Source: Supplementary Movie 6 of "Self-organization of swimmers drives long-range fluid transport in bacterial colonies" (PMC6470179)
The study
The authors examine how motile cells of flagellated bacteria behave in colonies on agar, mainly Proteus mirabilis, and what physical factors shape their motion near the colony edge.

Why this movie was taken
It films an "artificial colony", a drop containing motile cells alone, without the non-moving cells of a natural colony. GFP-tagged P. mirabilis KAG108 cells were collected from the leading edge of an expanding colony, washed, resuspended in motility buffer with 0.002% Tween 20 (a surfactant), and placed as a 1 µL drop on 2.0% LB agar containing the same Tween 20. The drop does not spread. This is a single-panel phase-contrast view of the drop edge with a 40× objective, so the GFP is not seen here. Sample temperature was kept at 30 °C by default. The printed clock runs from 0.0 to 7.9 s over 80 frames, about 0.1 s apart. Scale bar 20 µm.

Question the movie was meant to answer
How are motile cells arranged, and how do they move, at and near the edge of a drop that contains only motile cells?

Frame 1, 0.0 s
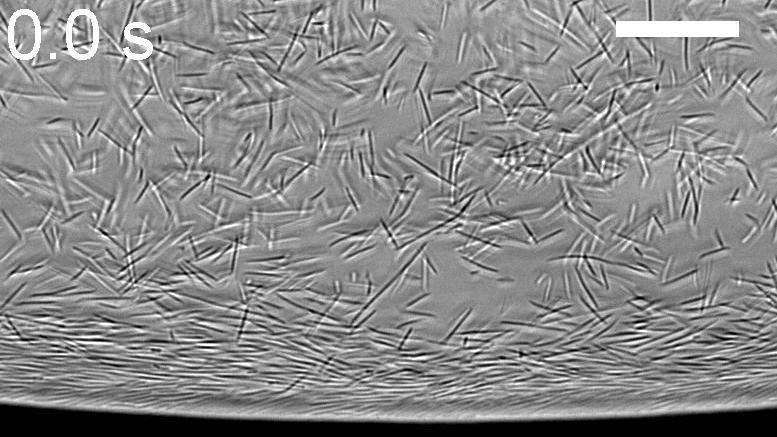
Proteus mirabilis cells are rods driven by many flagella along their sides, each rotated by a motor in the envelope powered by ion flow. Here the motile cells have been separated from the non-moving cells of their colony and share a thin film of buffer on agar. The film presumably thins toward its edge, where surface tension holds a swimmer back, and the drop does not spread. The experiment asks what arrangement motile cells adopt at this boundary on their own.

The cells are already in two states. Inside the drop they are loosely scattered, point in all directions and cross over one another; some look dark and others bright, probably because they lie at different depths. Most are only a few micrometres long, with an occasional much longer rod. Within roughly 15–20 µm of the edge, they pack into a dense band and lie nearly parallel to the boundary, with a few crossing it steeply. In the outermost 4–5 µm the rods instead share a slight lean, about 10° off the edge and all the same way, so a thin rim layer may behave differently from the rest of the band.

Alignment therefore needs no non-moving colony cells. Swimmers may accumulate by running into the edge and turning along it, while crowding of rods reinforces the order. Evaporation-driven flow toward the rim could also deliver cells. One frame cannot separate these or show who is moving; the following frames can test for swimming along the band and exchange with the interior.

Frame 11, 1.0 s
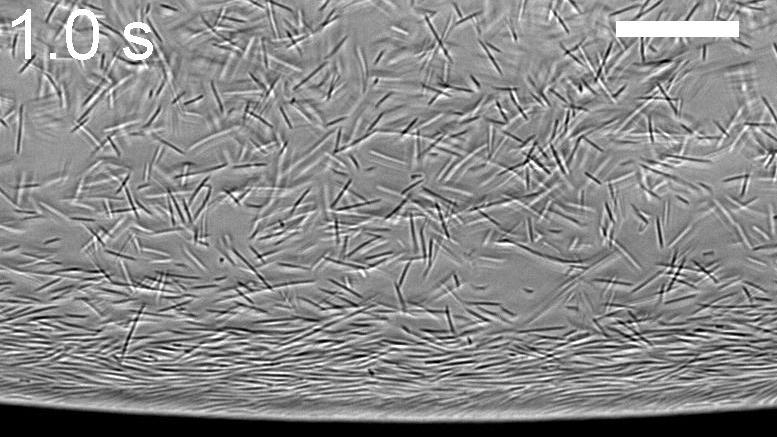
The cells at the very edge move together in one direction along it. In the outermost 5–6 µm, the shared pattern of leaning rods slides as a coherent stream at about 15–16 µm/s, clockwise around the drop as displayed, with the leading ends of the rods tipped toward the edge. This looks like swimmers pressed against the boundary and all circulating the same way, although fluid they drag along may add to it. A handed bias could set the direction: E. coli curves clockwise near a solid surface and counterclockwise near a liquid–air surface (PMC4438609).

Farther in, the band behaves differently. Its fine pattern is largely lost within 0.2 s with no single direction of travel, yet its width and alignment persist. Order there is maintained while its members move, probably because crowded neighbours leave a rod room to slide lengthwise but little to turn. Steep rods still overlie the band at new sites.

In the interior almost every rod has left its place within one second. Those that can be matched advance about 1 µm along their length in a tenth of a second, roughly 8–16 µm/s, and many neighbours change angle and separate, so a uniform flow toward the rim cannot explain the motion. The drop edge stays put, so this swimming is not pushing it outward. Exchange between band and interior remains unproven.

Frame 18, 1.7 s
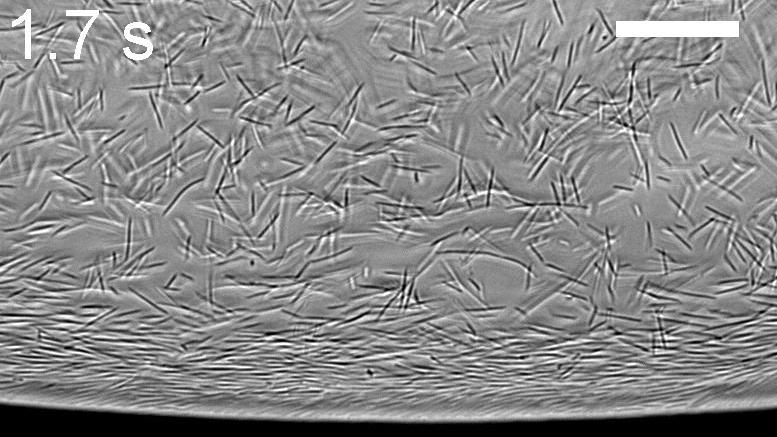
The motile cells sometimes travel as small rafts rather than singly. Three or four steep, nearly parallel rods keep together while they move about 9 µm toward the edge in 0.7 s (roughly 13 µm/s), ending at the inner fringe of the band. In swarming *P. mirabilis*, contact and entangled flagella can hold cells in rafts; here close side-by-side swimming or shared fluid motion could suffice.

The raft shows that interior cells reach the band, but its rods are still steep and converging, so this arrival has not yet become alignment. Other steep rods appear briefly among the aligned cells, perhaps passing above or below them.

A much longer rod, about 15 µm, bends from a shallow dip into an arch just inside the band, so it is flexible enough to be deformed by its own propulsion or nearby flow. The band and drop edge hold their positions as cells keep reshuffling, while the rim stream continues one way along the edge at about 16 µm/s, slightly faster than the raft.

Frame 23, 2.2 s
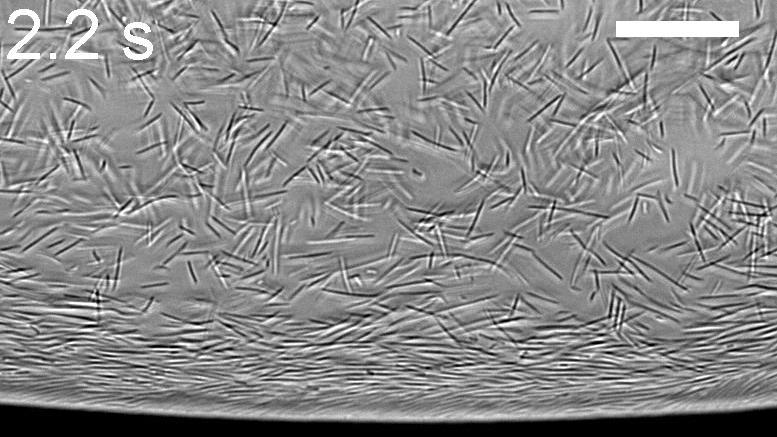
Swimmers reaching the edge band are turned into line with it, a step the previous note left open. The raft that arrived steep at 1.7 s leans over progressively, to roughly 45° within a few tenths of a second. By 2.2 s its rods can no longer be picked out individually and have apparently merged into obliquely lying cells at the band's inner side. A small steep group already within the band farther along also tilts and then disappears as a separate group.

The likely mechanism is mechanical: flagella keep pushing each rod forward while its front meets aligned neighbours, so the rod swings round until it can slide along them. Shared fluid motion could add torque, and some rods may instead leave the plane of focus.

Another tight raft of three or four parallel rods now stands steeply at the inner fringe, apparently having moved edgeward, so delivery continues. The band's fringe is locally oblique where the first raft merged. The rim stream is undisturbed by this: its rods keep their common lean of about 10° and slide on at roughly 15 µm/s along a stationary drop edge. Return from band to interior is still not evident.

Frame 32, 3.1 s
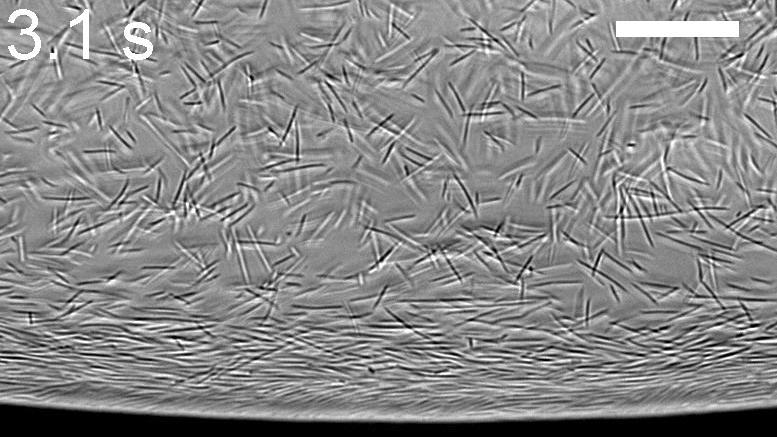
A compact raft can enter the edge band before the band turns it. The three or four parallel rods poised at the fringe push on about 7 µm toward the edge in 0.6 s (roughly 12 µm/s), staying steep among or over aligned cells. They lean only near 2.8 s and cannot be distinguished by 3.0 s. Farther along, another steep group within the band tilts to about 45° and then shallower. Both support alignment by neighbours, although the raft's end could also be a change of depth. Bundled rods probably resist turning better than a lone rod.

Not every cell is swimming freely: a short object inside the band and another just inward barely shift while rods stream around them. They are probably cells stuck or standing on end, although the one in the band could be debris. If they are held against the agar, their stillness says nothing about flow of the surrounding fluid. Despite these arrivals, the band keeps its width and the drop edge stays put; compensating return remains unseen. At the rim the common stream carries on at about 15–16 µm/s.

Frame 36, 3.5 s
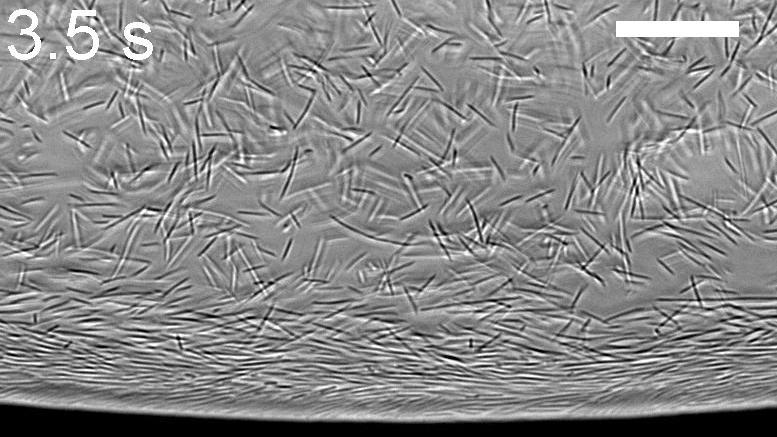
Not every rod inside the edge band is brought into line, and the exceptions are cells that are not going anywhere. At least three short, steep rods keep their places to within about 1 µm and hold their angles throughout these 0.4 s while aligned neighbours reshuffle around them. Finding several makes stuck or upright cells more likely than the debris I allowed for earlier, perhaps held against the agar. The contrast suggests that neighbours align only rods free to move and pivot. A steep pair at the band's inner side does lean progressively toward the edge direction.

Interior cells also gather and disperse collectively. Rods vacate a pocket roughly 10–14 µm across, leaving a crowded, fan-like cluster on one side and an arc of cells bordering it. Crowded swimming and the flows it stirs probably create such fluctuations, although cells may have changed depth. Two steep rods, probably at another depth, advance edgeward at roughly 7–10 µm/s, yet the drop edge stays put.

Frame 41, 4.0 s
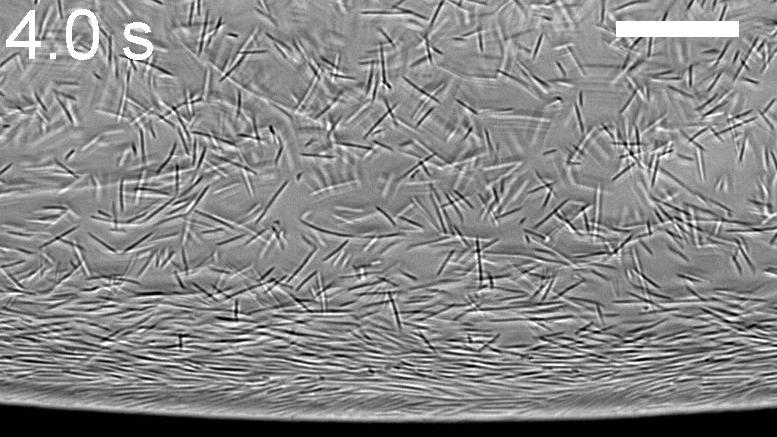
The crowding pattern inside the drop is transient. The pocket vacated earlier is being invaded by rods from its margins, although it remains sparser than its surroundings, and the crowded, fan-like cluster beside it persists with its rods rearranged. Nearer the edge, a notch in the band's inner side has filled. Swimming in many directions, with stirred fluid, would open and close such gaps without moving the drop edge.

Rods also join the band one after another, not only as rafts. A steep rod at the inner fringe appears to advance about 7 µm and lean over as it enters, while another follows at roughly 9 µm/s, still steep. This fits turning by neighbours after entry.

The short, upright cells within the band stay fixed through this half second, which strengthens the case for attachment. Just inside the band, what is probably the same long rod straightens, arches and then hooks at one end, again showing its flexibility. I still see no clear exit from the band.

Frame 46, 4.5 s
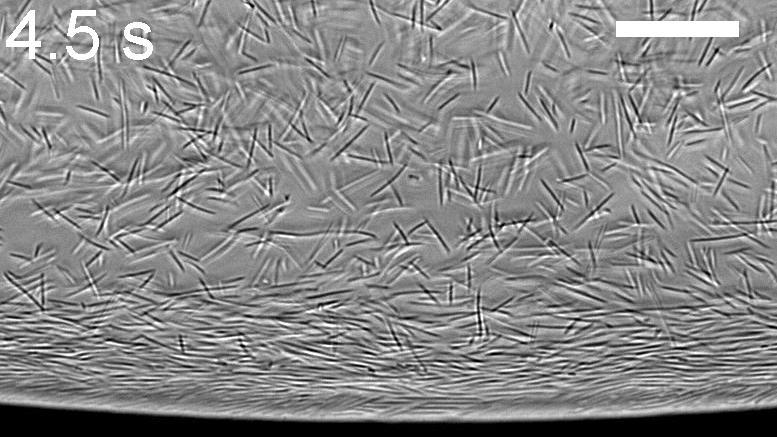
Some cells keep swimming toward the edge even inside the aligned band. A short upright rod, already among the aligned cells at 4.0 s, moves about 6 µm edgeward by 4.5 s (roughly 12 µm/s) and begins to lean only at the end, so not every short upright cell in the band is fixed. Another, deeper in the band, still holds its place to within about 0.5 µm, so attachment remains plausible for that cell.

A steep pair crosses from just inside the band into its inner rows, advancing nearly 9 µm without obvious turning. Contact with aligned neighbours therefore does not reorient every arrival promptly. These rods probably slip above or below the layer, where they meet little resistance, and swing over only where the film thins or crowding increases.

In the interior, the crowded cluster loosens while oblique, parallel rods gather beside it, another short-lived grouping. The rim stream keeps its direction and speed, about 15–16 µm/s, untouched by these arrivals, and the drop edge stays put. I still cannot identify a cell leaving the band.

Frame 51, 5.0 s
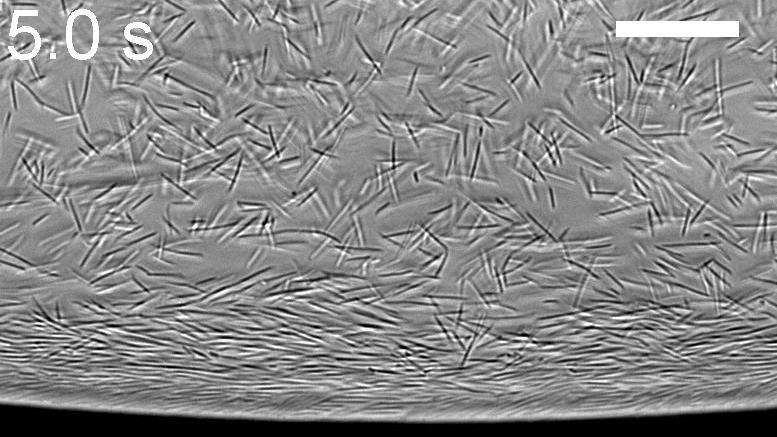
A cell I took to be attached now joins the band. The short, upright rod that had held its place deep among the aligned cells starts leaning by 4.7 s and is lost among oblique and aligned neighbours by about 4.9 s. Attachment was therefore at most temporary. Being pinned by crowding, or standing partly on end before tipping flat, would explain the pause equally well, although it may have left the focal plane.

The steep pair advances another 5 µm or so toward the edge (roughly 10 µm/s), slowing late. Other steep rods gather beside it, and the group splays into a fan leaning both ways. Neighbours can thus probably tip a rod toward either direction along the edge, as expected if they impose an axis rather than a heading.

The band's inner rows bow into a shallow arch where oblique rods gather. The rim is different: its rods share one lean and one heading, still sliding along the stationary edge at about 15 µm/s. Arrivals in the inner band thus have an axis, while the rim also has a direction. I still cannot identify a departing cell.

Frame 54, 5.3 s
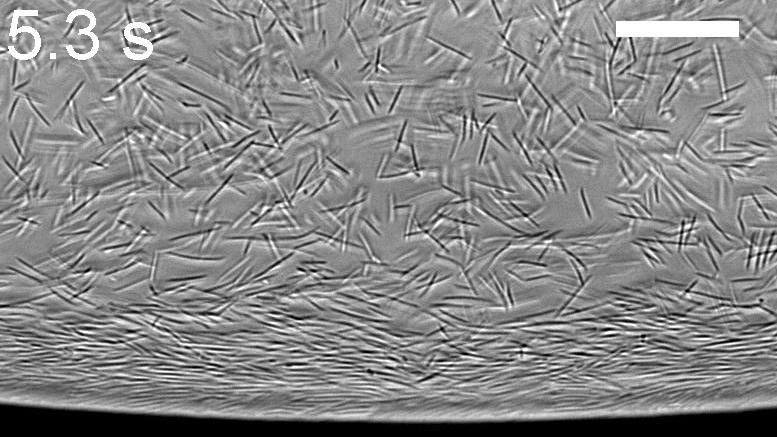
The splayed fan of rods in the band is brought closer into line within about 0.3 s, continuing the turning seen at 5.0 s. Its steep members are already hard to pick out by 5.1 s, and by 5.3 s mostly shallow, oblique rods occupy that region, some still leaning opposite ways. This supports neighbours imposing an axis without choosing a heading, although some steep rods may have left the focal plane.

Two rods just inside the band show the two kinds of motion that feed and probably sustain it. One, nearly upright, advances steadily edgeward by almost 4 µm (roughly 12 µm/s) without turning, reaching the fringe. Beside it, a slightly bent rod already near-parallel to the edge slides lengthwise at a similar speed. Different headings so close together point to self-propulsion rather than a common flow.

Steep rafts still stand farther along the fringe, so more arrivals are likely. At the rim the one-way stream runs on at about 16 µm/s past a fixed drop edge, and no departure from the band is identifiable.

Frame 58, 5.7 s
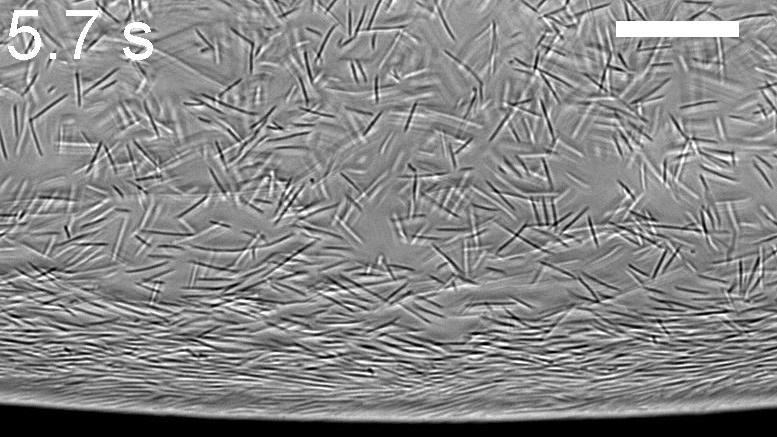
Steep rods keep advancing on the edge band and stay steep across the clear fluid outside it, so turning probably needs contact with crowded neighbours rather than mere nearness to the edge. The nearly upright rod from the last note travels about 4 µm further (roughly 11 µm/s) to the first aligned rows and leans only slightly. A second upright rod just behind it covers 5–6 µm in the same 0.4 s.

Farther along, a raft of about four parallel rods also moves some 4 µm edgeward, but it loosens from an even comb into an uneven fan before clear alignment. Its rods are therefore not rigidly coupled; close swimming and shared fluid motion could account for so brief an association.

Where the splayed fan was absorbed, the band's inner rows now bow around a small cleared notch. Cells may have slid along the band or changed depth, but no departing cell can be traced. The rim stream continues at about 16 µm/s and the drop edge remains in place, so disorder at the fringe does not reach the outermost cells.

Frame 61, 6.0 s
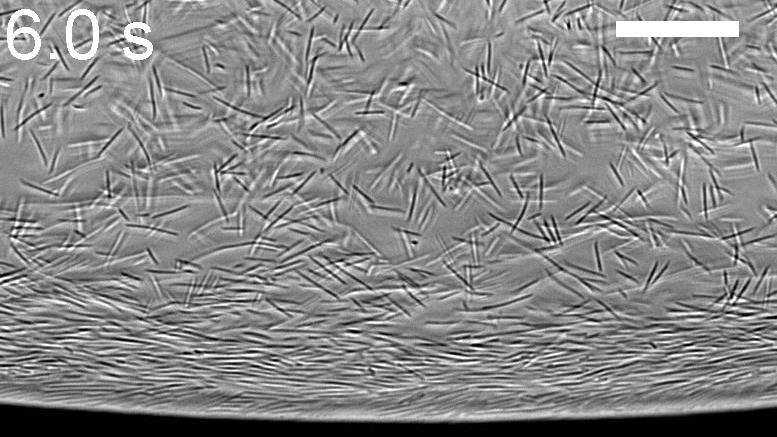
Steep rafts and aligned cells can occupy the same place with little effect on each other's heading, so the inner fringe probably holds more than one layer of swimmers. At 5.7 s two steep rods lie across shallow ones there. By 5.9 s four or so form a grid with them, joined by neighbours or by rods coming into focus. The steep set leans only a little and the shallow set not visibly, and their opposite contrast suggests different depths. The raft advances only 1–1.5 µm in 0.3 s, while a nearby upright rod covers about 3 µm and enters the band, so forward motion varies among adjacent arrivals.

Farther along, a comb-like raft approaches at roughly 11 µm/s across sparser fluid, its rods splaying slightly. It again travels steeply before meeting the crowd.

A very long rod just inside the band changes from a shallow dip to an arch, showing how quickly swimming forces or stirred fluid bend long cells. The rim stream keeps sliding one way at about 15 µm/s along the fixed drop edge, and I identify no departure.

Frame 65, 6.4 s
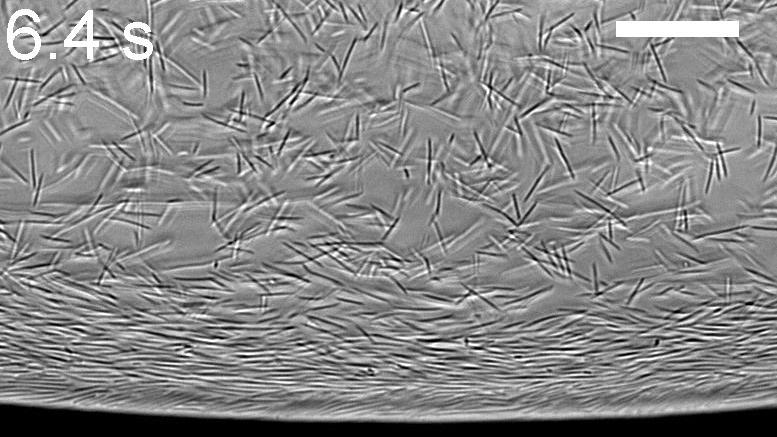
Steep swimmers reaching the inner fringe can drop out of view without any turn I can trace. Two upright rods in file push edgeward, the rear one by roughly 1–2 µm in each tenth of a second, the leader by less. By 6.4 s the leader is gone and the follower faint, both still steep when last seen, so they probably changed depth. Not every disappearance at the band should therefore count as alignment.

Contact can also disturb a raft. Three steep rods heading edgeward splay, and two end in a V whose tips meet near an oblique rod, while the third lags. The comb-like raft, still short of dense neighbours, keeps its angle and covers about 5 µm (roughly 12–14 µm/s).

A short cell in the interior, probably not swimming, drifts only about 1 µm edgeward meanwhile, so any local bulk flow is probably too slow to explain these advances. Within the band, small dark cells that stay put are probably tipped on end. At the rim, by contrast, the whole stream has moved some 6 µm along the edge in this 0.4 s, while the drop edge is unchanged.

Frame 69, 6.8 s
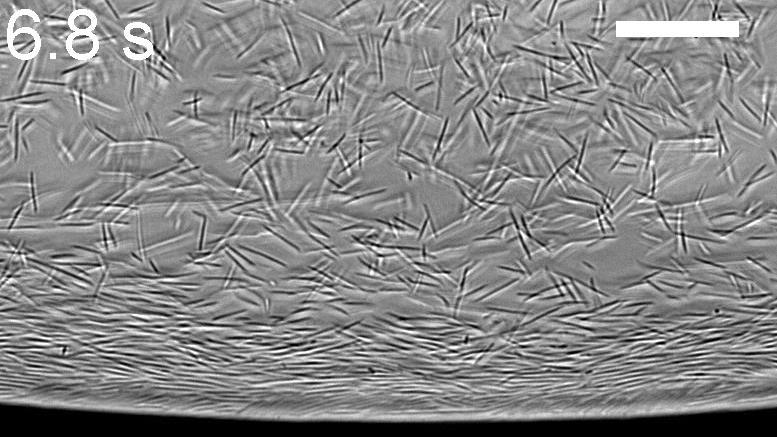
The comb-like raft at last meets the crowded fringe, and contact does not immediately turn it. Its three or four parallel rods keep their steep angle across sparse fluid, advance another 4–5 µm in 0.4 s (roughly 11 µm/s), and by 6.8 s lie across shallow rods as a grid. The crossing suggests that they overlap at different depths. Alignment therefore probably needs rods to share a layer, or longer contact than this.

The splayed V appears to close again. Its rods advance several micrometres and end as a nearly parallel steep group, although identities blur where they cross. If these are the same rods, a collision may perturb a raft without breaking it.

A short interior cell changes angle but moves less than 1 µm, arguing against strong local drift. In the band, one small dark cell stays fixed while another disappears, perhaps by tipping flat. Alignment now extends a few micrometres farther inward than before 6 s, so the band may be growing slowly as cells arrive. The rim stream runs on at about 15 µm/s and the drop edge is fixed, with no identifiable departure.

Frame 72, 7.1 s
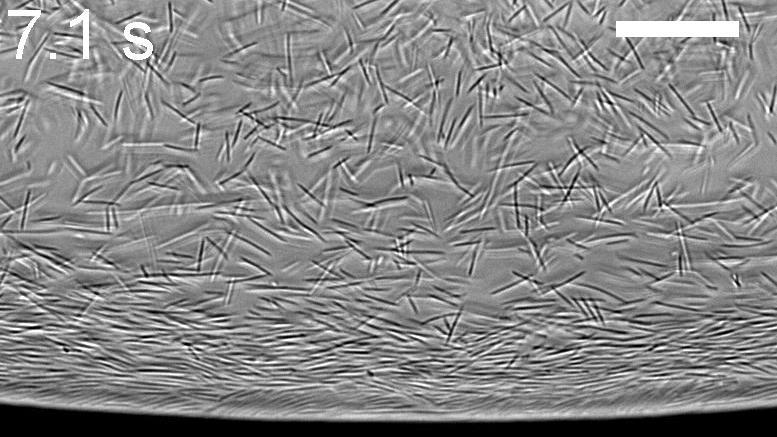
Motile cells near the band swim away from the edge as well as toward it, which begins to show the return traffic I had been missing. A close pair of steep rods just inside the band, still parallel, moves roughly 2.5 µm inward in 0.3 s (about 8–9 µm/s). Some 15 µm along the fringe, a single upright rod moves about 3.5 µm edgeward (roughly 12 µm/s). Opposite motion so close together fits self-propulsion rather than a common flow. The pair was already outside the dense band when first matched, so it is not proof of a departure.

At the fringe, a steep rod leans progressively from roughly 75° to 45° as it pushes into aligned neighbours, supporting turning on entry. The comb-like raft advances a further 3 µm or so edgeward yet keeps its rods steep and parallel, so a group again seems harder to turn. The fixed dark cell in the band only changes tilt, while the rim stream slides past at about 15 µm/s, so that cell is probably anchored rather than carried. The drop edge holds.

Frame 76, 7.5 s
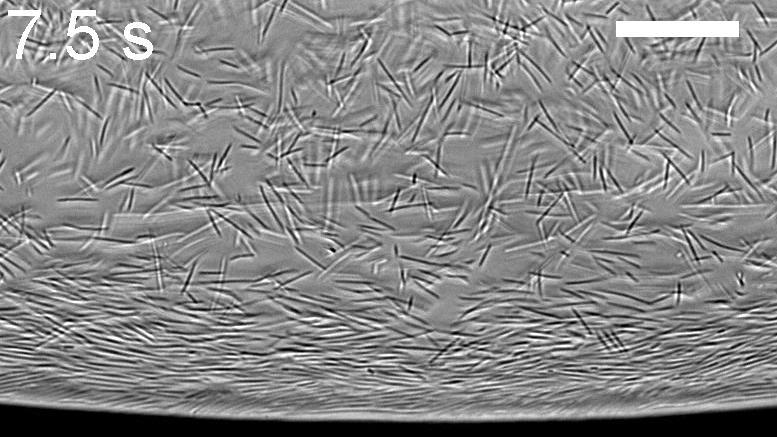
The comb-like raft is now inside the band and still swimming edgeward, so a group can cross several rows of aligned cells before they turn it. Its rods cover about 5 µm in 0.4 s (roughly 13 µm/s), stay parallel and lean only modestly more. Having kept that speed, they probably overlap the aligned cells at another depth. The lone rod that had leaned to about 45° sinks deeper but tilts little further, so turning need not finish promptly.

Near the band, swimmers continue to part ways. The close pair heading inward travels a further 2.5 µm or so from the edge while drifting sideways, as one upright rod advances nearly 4 µm edgeward and leans slightly, and a near-parallel rod slides lengthwise. Such divergent paths fit self-propulsion.

A cleared notch a few micrometres wide opens in the band's inner rows, with rods arching along one flank; they may have slid aside or changed depth. Traffic in the inner rows probably runs both ways along the edge, with a faint average shift opposite to the rim stream, which itself keeps to one direction at about 15–16 µm/s. The drop edge remains fixed, and no departure from the dense band can be traced.

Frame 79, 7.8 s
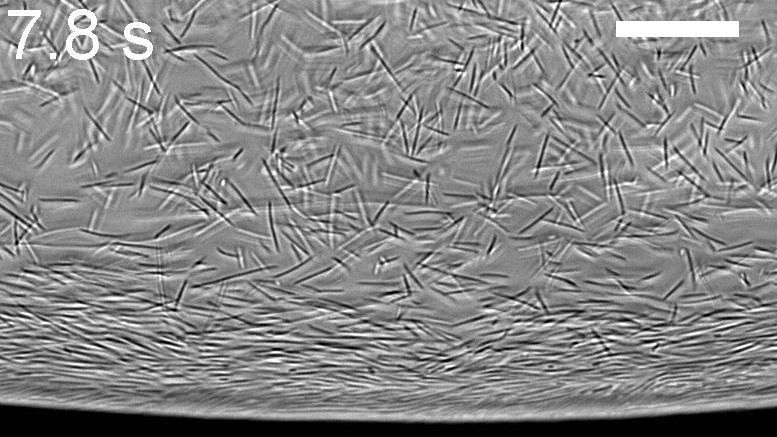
The comb-like raft ends inside the band within about 0.1 s, faster than the gradual turning seen elsewhere. Its steep rods fade almost at once, so they more likely changed depth than aligned. By 7.8 s a single oblique rod lies near their place; it had trailed the raft into the band and keeps pushing edgeward at roughly 11–13 µm/s without turning further.

At the inner fringe, an upright pair advances nearly 2 µm in one step, then under 1 µm over the next two, still steep. A neighbouring dark rod moves edgeward at roughly 9 µm/s, so the pair's stop looks local.

Return traffic is clearer: two rods in file swim inward at about 11 µm/s, the rear one starting just inside the fringe. Nearby, a rod slides parallel to the edge at about 10 µm/s. Departure from the dense band remains unproven.

The notch partly refills, while the rim stream still runs one way at about 15 µm/s along a fixed drop edge. Motile cells alone have thus kept a circulating rim, an aligned band behind it and a disordered interior throughout, without widening the drop, probably through continual arrival, turning and sliding.

